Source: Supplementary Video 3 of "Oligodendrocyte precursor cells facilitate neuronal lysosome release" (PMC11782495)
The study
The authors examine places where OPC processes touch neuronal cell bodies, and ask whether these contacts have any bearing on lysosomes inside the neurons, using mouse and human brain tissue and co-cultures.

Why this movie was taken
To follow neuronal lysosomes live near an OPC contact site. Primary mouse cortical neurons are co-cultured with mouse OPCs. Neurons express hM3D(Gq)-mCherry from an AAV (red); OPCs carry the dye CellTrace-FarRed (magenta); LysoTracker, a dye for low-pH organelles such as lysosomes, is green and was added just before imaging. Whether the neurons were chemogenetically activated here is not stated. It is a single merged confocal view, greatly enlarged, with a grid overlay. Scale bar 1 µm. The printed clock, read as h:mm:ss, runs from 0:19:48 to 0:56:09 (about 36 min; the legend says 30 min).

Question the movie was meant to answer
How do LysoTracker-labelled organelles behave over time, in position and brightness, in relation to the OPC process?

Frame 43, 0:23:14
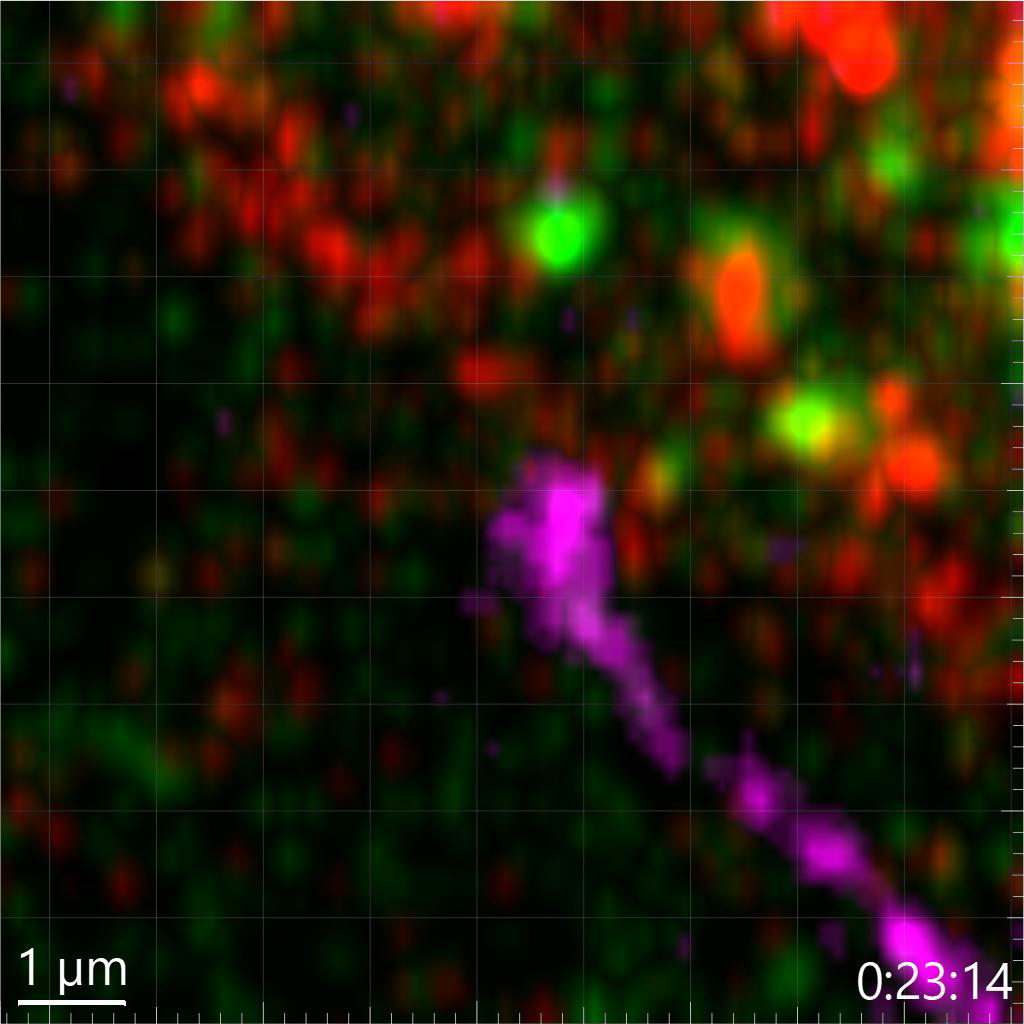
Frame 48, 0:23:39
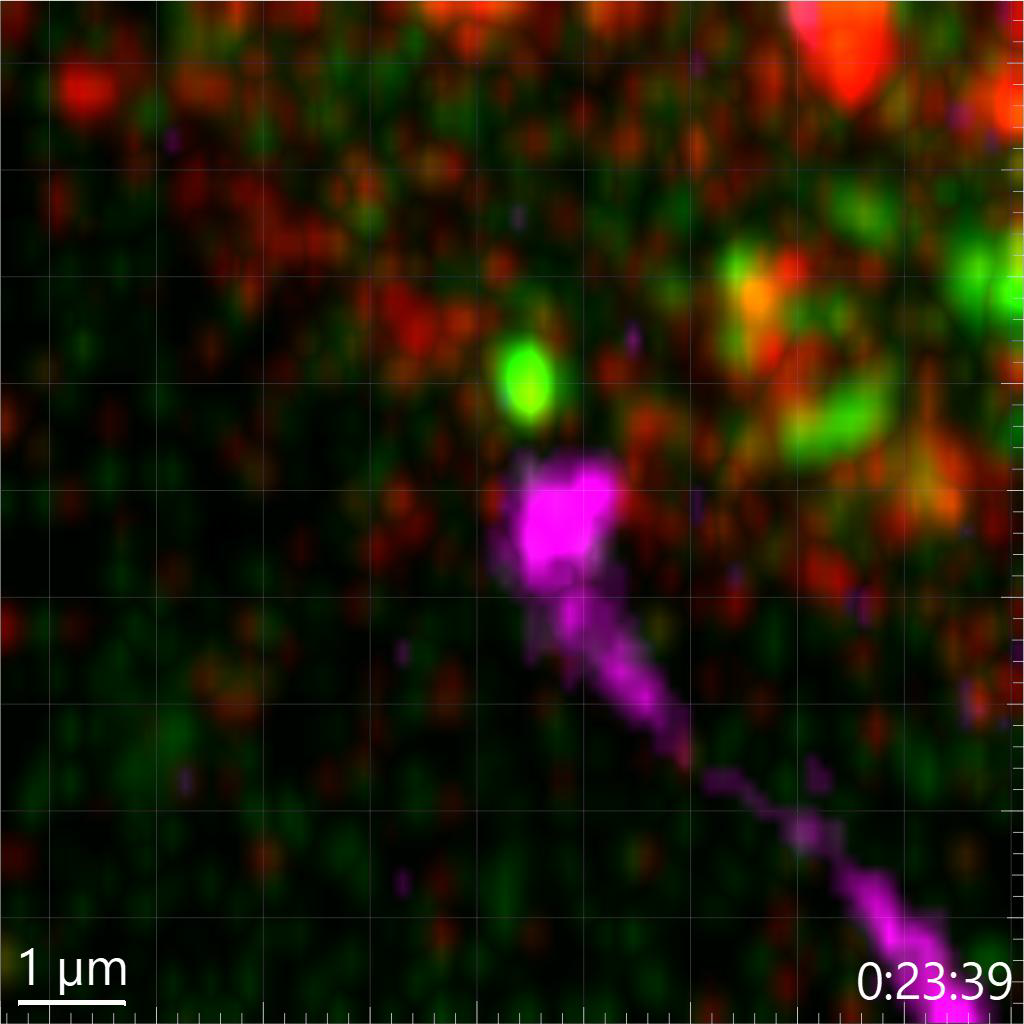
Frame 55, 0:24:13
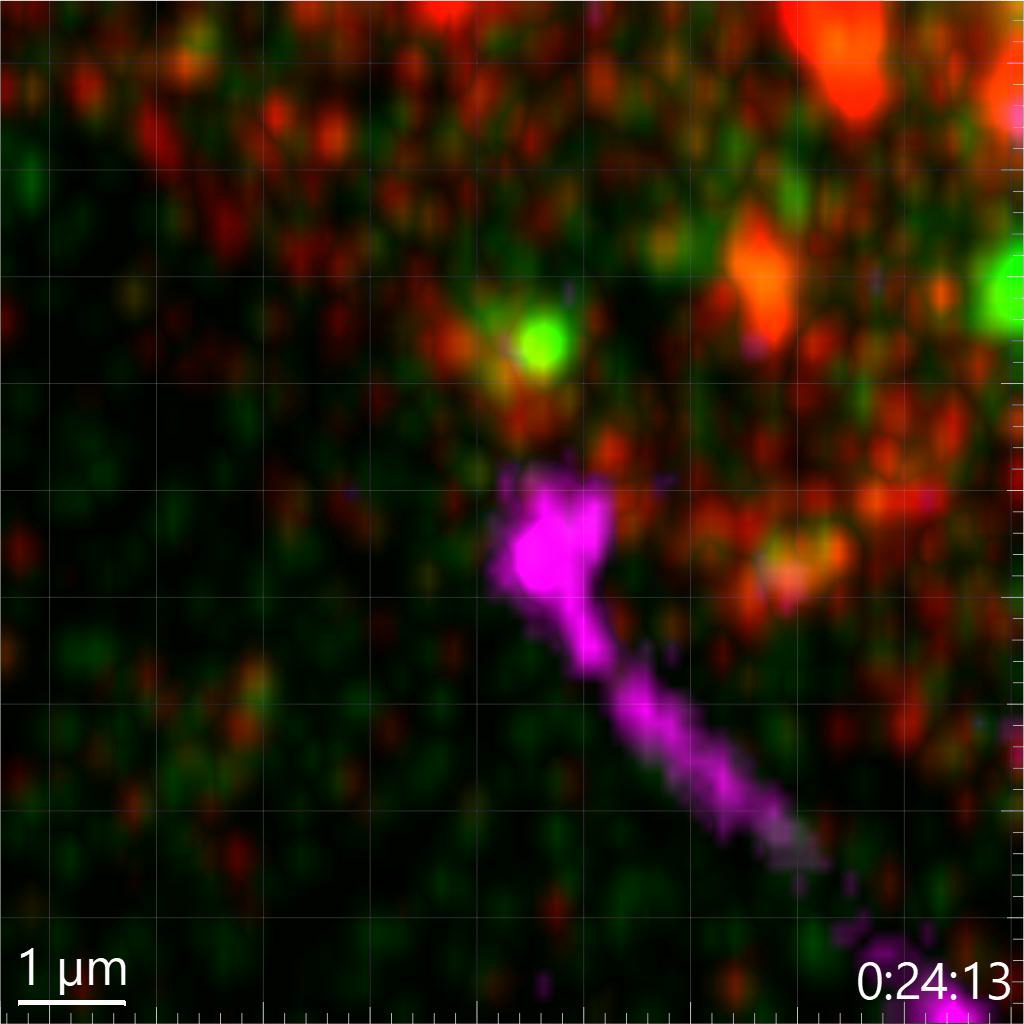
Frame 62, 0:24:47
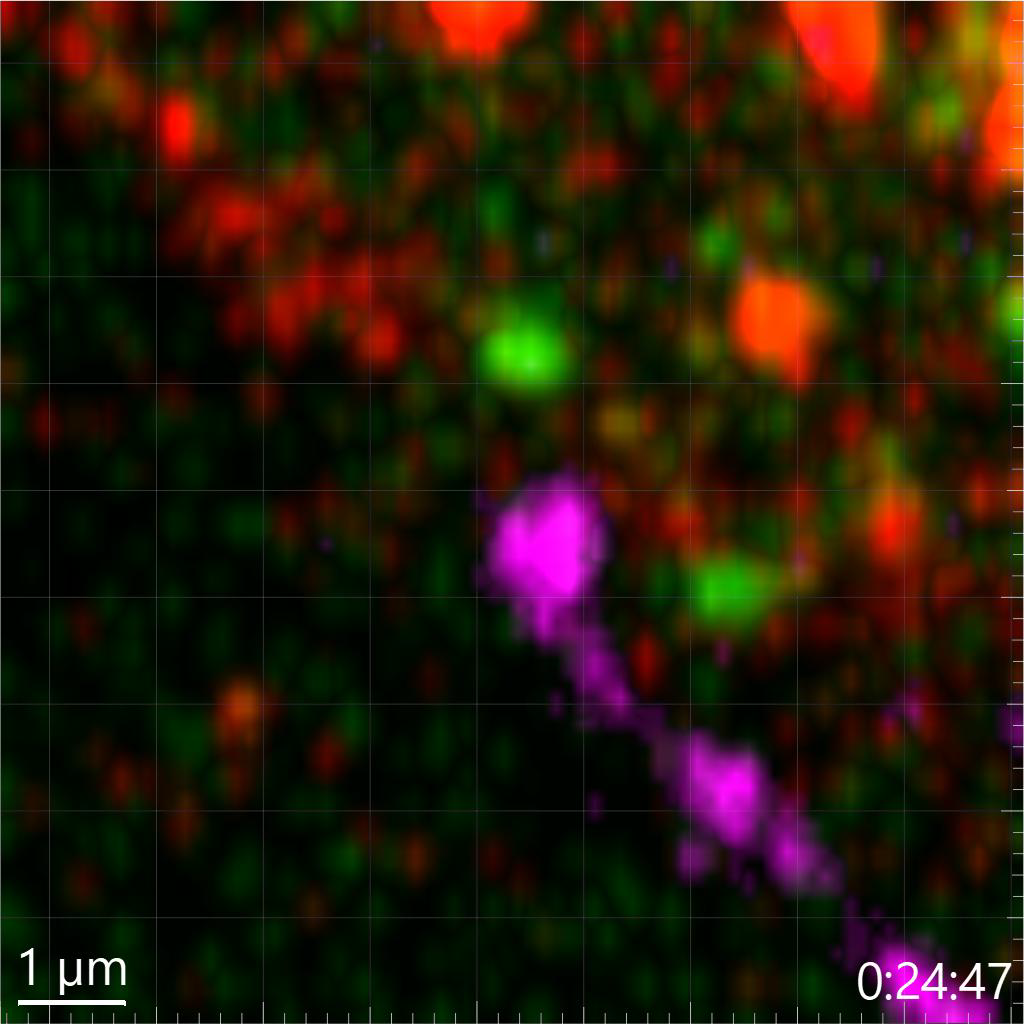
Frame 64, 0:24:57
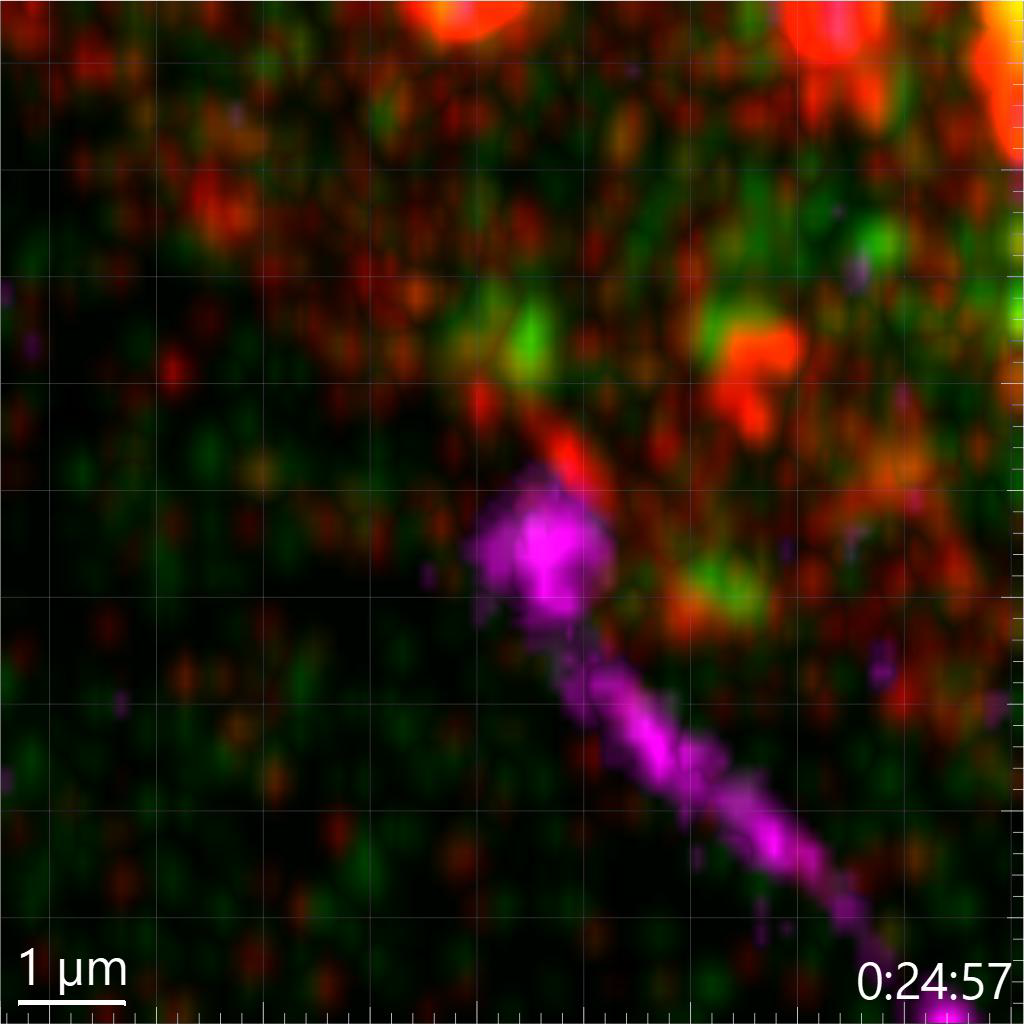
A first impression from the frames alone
One acidic neuronal organelle visits the OPC tip, backs off, returns, docks for minutes and slides around the tip surface. Seen: after more than 3 min nearly stationary, the organelle runs to about 0.3-0.4 µm from the swelling (0:23:14-0:23:39). It retreats, lingers, then returns and touches it (0:25:51-0:26:01). It sits on the flank until about 0:30, moves to the distal end of the tip by 0:30:25-0:31:49, and separates by about 0:33. The deepest large mCherry compartments barely move, so stage drift does not explain the runs. Known: lysosomes run on microtubules and can be held at the cortex. Inference: two visits, a long stay and sliding suggest a loose, reversible cortical tether opposite the glial contact, rather than a single chance pause. This is one organelle, with about 10 s effective sampling and no contact-free control.

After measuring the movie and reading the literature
Neuronal lysosome stops near, then touches, glial tip
One acidic organelle in one neuron moved to the cell edge in steps, stayed beside the tip of a glial cell process for about seven minutes and left, but the only other trackable organelle near that edge waited about as long without visibly touching the process, so a glial hold is not shown.

First, what could not be tested: the tether reading needs many organelles, 3D tracks, contact-free edges at matched depth and cytoskeletal perturbation. None is available. The evidence is one organelle at one contact, and one comparison organelle. Videos 4-6 lack LysoTracker.

What is seen. One acidic organelle in a neuron approaches an OPC tip, stays beside it, shifts and leaves. Only 112 of 200 frames are distinct, one about every 9 s. It first backs away to about 3.4 µm, then runs outward and stops with its centre 0.7-0.9 µm from the process for 44 s, close but not touching. It eases back to about 1.2 µm and after another 88 s crosses the rest within one sample. In 48 of 48 distinct samples from frame 75 to 159 it lies within 0.40 µm of the process. During this stay it moves once, by about 0.8 µm, from flank to distal end while the tip hardly moves. It separates near 32:52. So one of the reader's two visits is a contact.

Drift is present: an outside speck and the OPC tip shift together by about 0.7 µm. It is too slow for the runs. The neuron edge also moves by a few tenths of a micrometre and may add to the apparent slide.

The comparison. A second organelle jumps to the periphery and stays within 0.5 µm for 319 s, about 1.6 µm from the visible process; the visitor's longest stay at that radius is 289 s. At 0.4 µm the values are 255 and 265 s. Long peripheral stays therefore occur without visible contact in one of one comparison.

Against this reading: the comparison organelle stops deeper, 0.76 µm inside the edge, while only the visitor reaches the edge. On the flank the visitor's 120 s windows are the tightest (0.14 µm against 0.26 µm for the other). At 0.6 µm it stays longer, 422 against 338 s. The other organelle's later return may involve an identity swap, and a process above or below it cannot be excluded. A swap of the visitor at arrival is also possible with 1 µm z steps.

The paper shows this same organelle at 1531-2005 s in Fig. 2F and describes recruitment and return. The near stop, distances and dwell are not in the passages read. Nearest outside result: lytic granules at the T-cell synapse, with stays of minutes and brief lateral moves.

Inferred: ordinary stop-and-go transport with peripheral pauses, about 60%; an OPC-linked tether about 20%. Motors, tethering and any influence of the OPC are untested.

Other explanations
1. Loose, reversible cortical tether opposite the OPC contact (first reader). For: 48 of 48 samples within 0.40 µm of the OPC over about 7 min, one shift round the tip without leaving, tightest 120 s windows on the flank. Against: one organelle; only one of two visits touches; B stays about as long away from visible contact. Perturbation and matched-edge tests missing. About 20%.

2. Drift or whole-neuron movement makes the visits. For: about 0.7 µm drift, and the neuron edge moves back around 28-31 min, near the time of the shift. Against: A moves about 3 µm relative to the outside speck in fast steps; A and B depths are uncorrelated from frame 75 on (rho -0.06, p 0.62). Rejected as main cause; may add to the slide.

3. Organelle swap or axial overlap. For: z step 1 µm; A jumps 1.1 µm in one sample at frames 73-75, and frame 75 shows a second dim spot; the run at frames 41-46 also has jumps of 0.5-1.3 µm. Against: the authors treat it as one lysosome, with orthogonal views in Fig. 2F, which have few planes. About 15%.

4. A lies inside the OPC. For: white overlap, A's centre at the neuron edge for about 3 min. Against: it goes back into the neuron; overlap is expected at this z step; the authors withdrew an earlier transfer claim. Under 5%.

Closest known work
Nearest: PMC11782495 (source; passages and Fig. 2 opened). Same organelle: arrival, stay, return. Left as new: the near stop before contact, measured distances and dwell, the noted shift, and the comparison showing a similar stay away from visible contact, each n = 1.
PMC4546685 (passages opened): lytic granules at the T-cell synapse; fusing ones dwell from under 1 s to 239 s, some non-fusing ones last the whole recording, with low mobility, brief moves and lateral shifts. Same kind of behaviour; differs in cell type, TIRF and faster sampling.
PMC2943471 (passages opened): NK-cell granules show immobile, caged and directed motion; Rab27a is proposed to retain rather than stably dock them. Same loose-retention idea; no neuron or glia.
PMC8302662 (passages opened): stationary and moving lysosome pools in neurons; no glial contact.
PMC13211787 (opened): the authors' commentary; nothing on docking dynamics.
PMC3240744, PMC9452499 (search abstract or opening only): lysosomes move both ways on microtubules.

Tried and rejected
Automatic tracking was hijacked by neighbouring green spots and lost A at frames 43-57; a boxed tracker plus a check peaks for frames 43-59 replaced it. B after frame 116 was taken from a peak list; its return is uncertain. Drift as whole cause rejected with the outside speck. No common A-B depth change found from frame 75 on; this does not cover the earlier runs, where both move outward within about a minute of each other. Neuron-edge estimates at x=400-460 were unstable. B's distance to the OPC dips to 0.3-0.4 µm at single samples (three or four); magenta noise is the likely cause but this was not checked. Videos 4-6 viewed, not tracked. Matched-depth edge control: none available in the field.

